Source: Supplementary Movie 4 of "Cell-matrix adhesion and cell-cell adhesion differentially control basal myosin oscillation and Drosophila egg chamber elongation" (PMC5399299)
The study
The authors film the follicle cells, a single-layered epithelium around the germline in the Drosophila ovary, in dissected, live-cultured egg chambers. They alter cell–matrix or cell–cell adhesion and examine Rho1, ROCK, myosin II and F-actin at the basal side of the cells, and egg chamber shape.

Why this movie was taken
It is one of a set comparing wild type with altered adhesion. Here the cells overexpress Paxillin, a downstream effector of cell–matrix adhesion, used to enhance that adhesion. ROCK-GFP (green) reports the kinase ROCK; MyoII-mCherry (red) reports the myosin II regulatory light chain. Three panels show the same field: left, merge; middle, ROCK alone (grey); right, MyoII alone (grey). Confocal imaging of the basal plane, about 1 µm beneath the basal surface, stage 9–10 egg chambers (exact stage of this one not stated). One frame every 30 s, 31 frames, clock 0' to 15'. Scale bar 5 µm.

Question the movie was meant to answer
How do the level, location and timing of the ROCK and myosin II signals at the basal side behave in a cell overexpressing Paxillin?

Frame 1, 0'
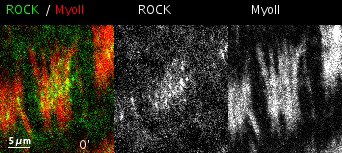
The follicle cells here are the epithelial sleeve around the germline, viewed at the face that sits on the basement membrane. Each carries a basal sheet of parallel actin bundles, known from other work to run around the egg chamber's circumference and to be anchored to the matrix through integrin adhesions. Rho1 activates ROCK, which promotes phosphorylation of the myosin II regulatory light chain, so myosin assembles on the bundles and pulls. In wild-type stage 9–10 cells, basal myosin rises and falls over several minutes, and this contractility limits widening and helps the chamber elongate. Excess Paxillin should strengthen the adhesion side, testing whether adhesion sets how much ROCK and myosin gather, where, and whether they still cycle.

At the start, the central cell is already heavily loaded with myosin: MyoII fills a broad medial array of aligned bundles that separates into distinct fibres toward the ends, where they probably reach adhesions. ROCK is more restricted, enriched as a patch of small clusters over the middle of that array, above a weak, noisy background. Neighbouring cells also hold dense myosin, with ROCK spots on it, while the zones between arrays are myosin-poor. One frame cannot distinguish a sustained state from the peak of a pulse.

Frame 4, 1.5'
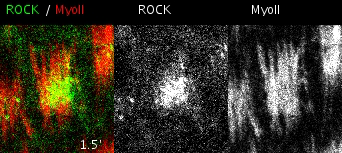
The central cell is recruiting a surge of ROCK to the middle of its basal myosin array. Its scattered clusters brighten slightly by 0.5', then give way by 1' to a dense patch 6–7 µm across, which persists at 1.5'. Half a minute is too quick for new synthesis, so existing kinase is probably being captured at the basal cortex. Active Rho1 could trigger this, but in wild type basal Rho1 activity sits at the junctions and does not pulse, while ROCK amplifies its own recruitment (PMC5865161), so a Rho1 burst need not be the cause. A focus shift is unlikely, because the neighbours keep only small ROCK spots. The first frame therefore caught ROCK early in a rise, not at a peak.

Myosin has so far followed only a little: the same aligned bundles persist, with a small gain clearest along one margin of the array, where the gap beside an outlying fibre starts to fill. In wild type myosin trails ROCK by nearly a minute (PMC5865161), so a larger response could still be on its way. The neighbour facing that margin loses roughly a tenth of its myosin signal over the same interval, so these cells are not in step.

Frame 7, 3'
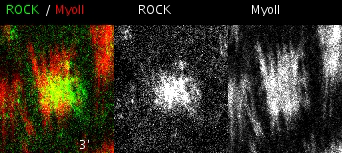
The central cell is holding its ROCK surge and extending it sideways, and its myosin array is now starting to widen behind it. The dense ROCK patch has lasted about two minutes; by 2' to 2.5' a fainter halo appears on one flank and strengthens by 3', making the patch about a quarter wider. It lies partly beyond the dense bundles, where MyoII is sparse, so ROCK is probably not just bound to myosin filaments; diffusion and self-amplified capture at the cortex could carry it there. The bundle ends stay mostly free of ROCK.

The MyoII response comes at the array's edges. On the margin opposite the halo, the gap between an outlying fibre and the main array fills in, with signal up by nearly a third since 1.5', and the array widens from about 7.8 to 8.5 µm. A faint strand also strengthens beside the halo. The middle of the array changes little, perhaps because it is already well loaded, although display saturation could hide a small gain. Starting one to two minutes after ROCK rose, this fits ROCK-driven assembly with a short lag.

Both neighbours lose their ROCK spots and also some myosin, so they are unloading while the central cell loads.

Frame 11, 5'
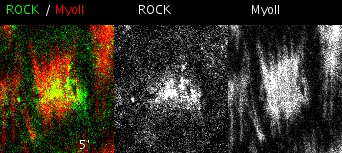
The central cell's ROCK surge has passed its peak and is breaking up while its myosin array goes on widening. ROCK is at its maximum from 3' to 3.5', already patchy at 3.5', and by 5' it has resolved into several clusters with gaps between them, dimmer overall. Both channels soften at 4', probably from a focus shift, but the fragmentation persists once they sharpen. Kinase is probably leaving the basal cortex faster than it is captured. In wild type, myosin phosphatase arrives after myosin and helps switch ROCK off (PMC5865161), so falling Rho1 activity need not be the cause. The loss is uneven: the flank beyond the dense bundles keeps gaining ROCK and now stands out as a separate cluster.

MyoII does not fall with ROCK. The array reaches about 9 µm in width by 3.5' and fills in along the margin opposite the ROCK-rich flank, and a thin myosin strand becomes clearer along that flank, which fits local assembly following the kinase. A lag of this order also occurs in wild type, so it does not by itself show bundles stabilised by adhesion.

Myosin in both neighbours declines, one thinning to separate fibres and the other dimming by about a tenth, so the cells remain out of step.

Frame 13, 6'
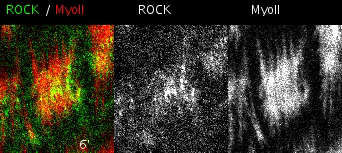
The central cell is losing most of the rest of its ROCK surge, while its neighbours start one. The clusters left at 5' shrink at 5.5', and by 6' only smaller remnants remain over the middle of the array, with narrow streaks along its edge. The flank domain that outlasted the first breakup is now going too; its remaining ROCK lies close to the thin myosin strand there, perhaps held by the bundles after the broader cortical pool has left.

Beyond that flank, the next cell gathers a diffuse ROCK patch over its dense myosin, faint at 5.5' and clearer at 6', and its myosin, which had dimmed, begins to recover. The opposite neighbour also gains a little ROCK. These opposite changes argue against bleaching or a focus shift as the main cause of the central loss, and suggest that each cell times its own ROCK recruitment.

The central MyoII array remains dense, with its widened margin and flank strand still in place. Myosin has thus outlasted the ROCK peak by almost three minutes, which fits slower disassembly, although wild type is needed to credit Paxillin.

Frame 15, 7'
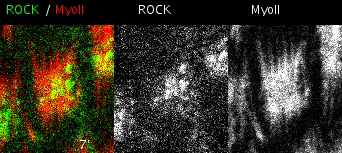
Two neighbours are now loading ROCK while the central cell keeps a small residual pool, so each cell is still running its own kinase cycle. In the neighbour beyond the former flank domain, the patch begun by 6' becomes dense by 7'. On the opposite side, the second neighbour holds ROCK spots at its edge at 6.5', and within another half minute gains a bright patch, again fast enough to suggest capture of existing kinase. Its myosin is still sparse and fibrous but is already refilling from its low near 4', by roughly a quarter. The other neighbour's myosin is recovering too, so assembly begins while ROCK is still accumulating rather than waiting for its peak.

In the central cell, ROCK on the flank has thinned to a weak residue, while the remnants over the array form a few compact, rounded clusters at 7', slightly brighter than at 6.5'; a change seen in one frame is too brief to call a new rise. The central MyoII array remains dense, but the margin that filled in during the surge has begun to thin slightly, as has the flank strand. A small focus shift at 7' could contribute, so this is only a hint that myosin is starting to unload there.

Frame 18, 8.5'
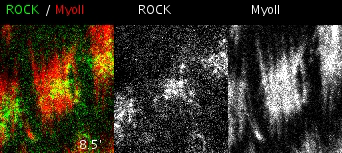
The central cell's ROCK has settled to a low floor instead of disappearing. Its clusters dim at 7.5', and at 8' and 8.5' a smaller patch persists over the middle of the array with little change in amount, even though the clusters look more joined. A short arm of ROCK reappears along the flank near the thin myosin strand, so kinase is still being captured locally.

MyoII stays dense over the middle of the array, but the margin opposite the strand continues to thin, by about a tenth since 7' and a fifth from its fullest near 5.5', although the movie is sharp again. Myosin at this edge therefore falls a few minutes after ROCK, while the strand, close to the remaining kinase, holds. Low residual ROCK and slow turnover could both help keep the core loaded.

The neighbour beyond the flank keeps its ROCK, though its patch loosens and dims somewhat, and its myosin goes on recovering. In the opposite neighbour, ROCK spreads from a compact patch into a broader, more diffuse zone, and myosin gains about another sixth while remaining fibrous. Both neighbours are thus building myosin during and after their ROCK rise.

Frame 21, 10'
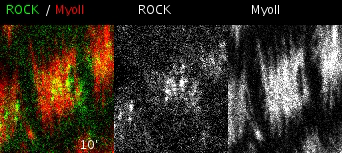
Both neighbours are past their ROCK peaks, while the central cell redistributes a low pool of kinase. Central ROCK brightens briefly at 9', then by 9.5' sits in a few bright clusters, some elongated along the bundle axis, which persist at 10'. Between and beyond them lies a weaker haze that again reaches the flank beside the thin myosin strand, so ROCK shifts toward that flank without much change in the total. The cell stays near its lowest ROCK level, but above background.

Central MyoII is not uniformly constant. The margin opposite the strand reaches its thinnest at 9.5', down nearly a third from 5.5', after ROCK there faded. The strand instead strengthens beside the returning haze, and the middle of the array stays dense. Persistent loading therefore describes the core, while the edges still rise and fall behind local ROCK.

The neighbour beyond the flank fades to a dim, diffuse ROCK zone, and the opposite one shrinks to a few narrow streaks along its fibres. Myosin in that opposite cell continues the filling that began before its ROCK peak and is still rising at 10', while the other neighbour's myosin is back near its starting level. Myosin thus keeps accumulating as the kinase leaves.

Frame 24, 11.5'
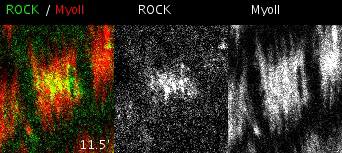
The central cell has begun a second ROCK rise, and its myosin array is widening again with it. The gaps between its clusters fill in at 10.5', ROCK then spreads toward the margin opposite the thin myosin strand, and by 11.5' it forms a dense band across nearly the full width of the array. The band is as wide as the 3' surge but shorter along the bundles and weaker overall. The haze outside the strand recedes somewhat. Kinase is being recruited again across the middle of the basal cortex, with the bundle ends still largely free of it.

The myosin response is again at the edges: along the margin ROCK has just reached, MyoII recovers by about a fifth from 10' to 11.5', and the array broadens slightly. The middle of the array shows no gain. This repeats the order seen in the first surge, when the same margin filled soon after ROCK rose, so ROCK probably drives both rounds.

Both neighbours continue to lose kinase: one loses its streaks by 11.5', the other keeps little beyond one compact spot. Their opposite course again argues for cell-by-cell timing. Both still hold full myosin loads, consistent with myosin falling later than ROCK.

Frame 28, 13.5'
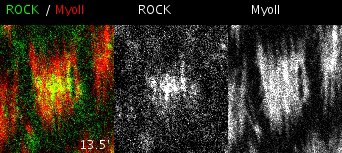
The central cell is still loading myosin under its second ROCK rise, while the neighbour beyond the flank strand unloads. Central ROCK stays as a broad band that peaks at 12.5', then draws in somewhat: by 13.5' it is densest over the middle of the array, with a separate cluster at one edge and a narrow arm beside the flank strand. Beneath it the MyoII array goes on expanding. The margin opposite the strand gains another tenth, the strand brightens by a similar amount, and the densely loaded area grows by roughly a tenth, to about its largest so far. The core changes little.

In that neighbour, MyoII thins from a bright, filled block at 11.5' to dimmer, separate fibres at 13.5', losing about a fifth of its signal. The loss starts some two to three minutes after its ROCK patch had mostly dispersed; only the compact ROCK spot remains, fainter. The central fibres stay sharp, so general defocus or bleaching is unlikely. Falling ROCK is probably followed, after a lag, by dephosphorylation and filament disassembly. Repeated ROCK recruitment may therefore be what keeps the central array loaded.

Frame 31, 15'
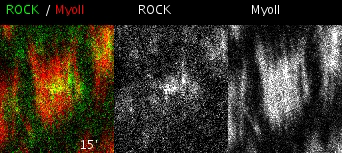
The central cell is shedding much of its second ROCK surge as the neighbour beyond the flank strand gathers ROCK again. Central ROCK stays broad through 14.5', reaching the flank again, then shrinks by 15' to a compact cluster over the middle of the array plus a narrow arm beside the strand. Both channels look softer at 15', much as at 4', so part of this drop may be focus.

In that neighbour, ROCK spreads from the compact spot along its myosin by 14' and 14.5', then becomes broader and more diffuse. Its MyoII has stopped falling but has not clearly risen by 15', so any reloading still lags the kinase. The opposite neighbour gains only a faint ROCK haze while its myosin continues to thin.

Central MyoII is at its broadest at 14' and 14.5', then looks slightly weaker in the softer last frame. Over the whole movie this cell keeps a densely loaded core for 15 minutes, about two wild-type cycles of roughly 7 minutes (PMC5865161), while its edges fill and thin after each change in ROCK. Strengthened adhesion could favour such sustained contractility, but attributing it to Paxillin needs matched controls.

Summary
Basal follicle cells contract through parallel actin bundles anchored to the matrix. Rho1 activates ROCK, which promotes myosin II phosphorylation and assembly on the bundles. Here the central cell carries a dense core of MyoII from 0' to 15'. Its ROCK is far more dynamic: it surges over the middle of the array by 1'–1.5', peaks and widens at 3'–3.5', fragments by 5', and settles to a low floor from about 7.5' to 10'. It rises again from 10.5', peaks near 12.5', and shrinks by 15', when slight defocus may exaggerate the loss. The array follows at its edges: it widens from about 7.3 to 9.5 µm by 5.5', one margin thins by nearly a third to 9.5', then refills by 14.5', and a strand grows along the other flank.

Neighbours follow their own timing. Both gain ROCK from about 5', peak around 7'–8.5' and lose most of it by 11.5'. Myosin in both falls from about 1.5' to 4', recovers by about 11', then falls again, in one by 13.5' and in the other by 15'. Recruitment is therefore probably timed within each cell.

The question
The movie answers this partly. In the central cell, MyoII is abundant over the medial array, and its total varies only modestly after the first surge. ROCK is confined mainly to a medial zone, sometimes reaching one flank, with maxima near 3'–3.5' and 12.5', and never disappears. In the paper's wild-type movie, ROCK rises and falls back within about five minutes, and medial myosin rises several-fold one to two minutes behind it and falls nearly as far; wild-type cycles last about 7 minutes (PMC5865161). The contrast fits enhanced adhesion favouring sustained myosin loading with weak oscillation. It cannot prove higher levels: only one cell of each kind was compared, display scaling is unknown, and MyoII partly saturates. Cells over the oocyte at stage 10B also normally hold high myosin with reduced oscillation (PMC7961075), so stage could contribute. The neighbours, whose Paxillin level is not stated, still cycle.

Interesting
First, the edges of the loaded array still cycle. One margin fills, thins and refills about a minute or so behind local ROCK, close to the wild-type lag of nearly one minute (PMC5865161). Persistence may therefore be a property of the core, where baseline ROCK stays raised or saturation hides change. I am fairly sure of the order; unsaturated imaging with acute ROCK inhibition would test the cause.

Second, ROCK returns to the middle of the array and largely spares the bundle ends, where adhesions probably lie. Adhesion may act at a distance: cell–matrix adhesion promotes basal junctional Rho1 (PMC7961075), and ROCK flows inward from junctions in wild type while Rho1 activity there does not pulse (PMC5865161). The ROCK fluctuations here need not mean Rho1 fluctuations, and this movie has no Rho1 reporter. Imaging ROCK with a Rho1 activity sensor and tagged Paxillin would test this.

Third, neighbours start to rebuild myosin while ROCK is still rising, but their myosin peaks later, with a best-fit lag of two to three minutes. Myosin may thus accumulate for as long as ROCK stays high, so closely spaced ROCK rises could merge into steady loading. I hold this tentatively, from few events; cross-correlation over many cells, plus myosin decay after ROCK inhibition, would test it.

